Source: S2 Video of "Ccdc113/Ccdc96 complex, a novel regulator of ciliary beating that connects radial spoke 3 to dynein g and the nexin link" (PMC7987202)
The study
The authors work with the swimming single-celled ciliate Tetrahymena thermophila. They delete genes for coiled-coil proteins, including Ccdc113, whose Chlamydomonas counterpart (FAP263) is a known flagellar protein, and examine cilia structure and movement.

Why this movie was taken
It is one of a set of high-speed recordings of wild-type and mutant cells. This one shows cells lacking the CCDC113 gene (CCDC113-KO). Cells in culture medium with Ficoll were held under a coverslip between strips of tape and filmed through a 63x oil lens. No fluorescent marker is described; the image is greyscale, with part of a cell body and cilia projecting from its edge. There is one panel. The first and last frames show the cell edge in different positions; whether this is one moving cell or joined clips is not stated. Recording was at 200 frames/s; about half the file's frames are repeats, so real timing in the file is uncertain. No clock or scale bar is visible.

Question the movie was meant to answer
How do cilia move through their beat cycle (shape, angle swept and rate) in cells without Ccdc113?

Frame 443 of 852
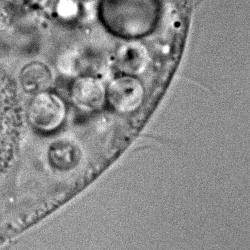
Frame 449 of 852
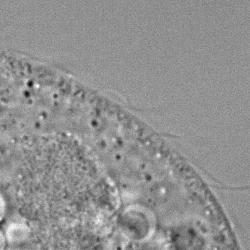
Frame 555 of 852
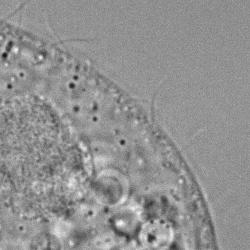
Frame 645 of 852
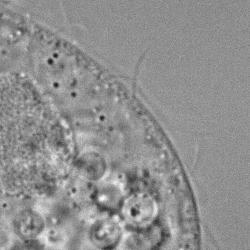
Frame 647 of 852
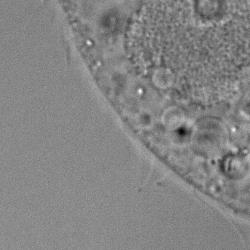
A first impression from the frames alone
The return stroke is made by an extended shaft pivoting at its base, far from the cortex. Seen: one cilium stands well out from the surface and swings toward the cell's front, its base tilting past perpendicular before the trailing tip. The motion recurs about 43 distinct images later at about the same place. Established (from the notes): the wild-type recovery path lies close to the surface. Inference: the sharp bend that normally keeps recovery low is weak or misplaced, so the cilium pushes fluid forward and cancels some thrust. Recurrence at one position suggests a property of that cilium or row. The alternative is that cell roll turned a normal sideways recovery into profile.

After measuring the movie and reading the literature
One mutant cilium returns forward standing tall
In one of three measured clips of cells lacking Ccdc113, a single cilium swung forward, apparently on its return stroke, while standing well away from the cell surface; this was seen once in full and once in part, too rarely to blame the mutation.

A Tetrahymena cilium normally strikes backward as a straight rod and returns bent and low. The first reader saw a cilium in a CCDC113 knockout return standing tall, twice at one place. I asked whether that is so, and whether it was the return stroke.

What could not be tested comes first. Nothing in view marks the front of the cell, there is one wild-type field, and events per cilium were not counted. The effect of the mutation is therefore untested.

After removing drift, one mid-flank base could be followed. The shaft swings backward as a straight line up to frame 521. The base then tips forward first, from +23 degrees at 533 to -49 at 549, while the outer half still points back. The bend moves out to the tip, and the straight shaft continues to about -75 degrees by 577. The motion starts again at 633-645, about 44 distinct images later, and the clip ends. The preceding cycle moved at the base without an extended shaft. So there is one full event and one partial one, in one cilium, in one of three measured knockout clips.

Body drift opposes the dominant high sweep in seven of seven mutant clips, and a neighbour sweeps straight to the lower right. I infer that upper left is the front and that this is a recovery stroke.

High tracks, with versus against the power direction, number 5:3 in this clip, 2:0 and 7:0 in the other knockout clips, and 13:1 in wild type, where the one is very short. Pooled, that is 3 of 17 against 1 of 14, which does not separate the genotypes. Low tracks showed the expected return in wild type but ran mostly the other way in the knockout, so the test is weaker there. A shorter event occurs once in CCDC96-coDel. Cell roll is unlikely, since a shaft far outside the silhouette really is far from the cell.

Lost thrust is not supported: the body was equally slow just before and after the first event, and faster during the second. An absent bend is also wrong: it is present, but late and high.

The paper reports a delayed curvature shift still under way as the cilium rises and draws raised, hooked positions. It does not draw the straight forward sweep, and its fans carry no direction. Late-bending, pausing or backward-moving cilia are described in other Tetrahymena mutants. I regard this as a rare, extreme case of a known defect. Direction-coded tracing of many cilia in both genotypes, with an anatomical marker of the front, would settle it.

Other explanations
1. It is the power stroke and polarity was misread (about 12%). Against: drift in 7 of 7 clips, neighbour's straight opposite sweep. For: no anatomical landmark, and low tracks in KO run mostly backward, as a low return should not.
2. Two cilia in adjacent rows taken for one (about 10%). The base is unseen at 525-531 and distal trace weak at 541-549. This would weaken the link between backward and forward strokes, not the 549-577 sweep.
3. Transient stroke reversal, collision or drag by a neighbour (about 10%). The neighbour lingered tilted forward from about 565 to 611. Not separable here.
4. Cell roll showing a normal low recovery in profile (under 5%). A shaft seen well outside the silhouette is at least about that far from the cell (geometric inference, assuming the focal outline is close to the silhouette).
5. Noise or artefact (under 3%): most peaks at 557-593 are 5-17 MAD.
A separate point, not a rival: the same event might occur in wild type at a low rate; one field cannot exclude it.

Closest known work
Nearest: PMC7987202 (the source; passages read, figures viewed): same mutant, late bend with the cilium already raised. Left as new: the shaft then straightens and goes on forward at height, in one cilium.
PMC9776847 (CFAP91-KO Tetrahymena, passages read): some cilia pause or slightly move back during the power stroke and struggle to start the recovery bend; no full extended return described in the passages read.
PMC12399478 (RSP3B-KO, passages read): distal end still bending in the power stroke; cycle-to-cycle variation in one cilium.
PMC6208767 (FAP43/FAP44/DYH6/DYH7, passages read): smaller, more perpendicular or incomplete strokes.
PMC12517402 (tip path in normal Tetrahymena, passages read): slow stroke near the surface.

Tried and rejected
Misread polarity: tested by drift and high-track direction; not favoured, not excluded. Lost thrust read from body speed: came out against. Fourier score with automatic edges: outline ran round the image border, score not used (its drift values are). Structure-based score: found almost nothing even where motion is obvious, not used. Wild-type panels of a check: the same window (1-150) that gave clear tracks in a check gave none; vertical streaks suggest sampling inside the body, so discarded. Low-track test: worked in wild type, did not show the low return in KO. CCDC96-coDel event checked by eye: an extended cilium rises forward at about 541-553, then goes back. The wild-type 12 px and DRC3-coDel 11 px reverse tracks were not inspected. Track counts are small and threshold-dependent.

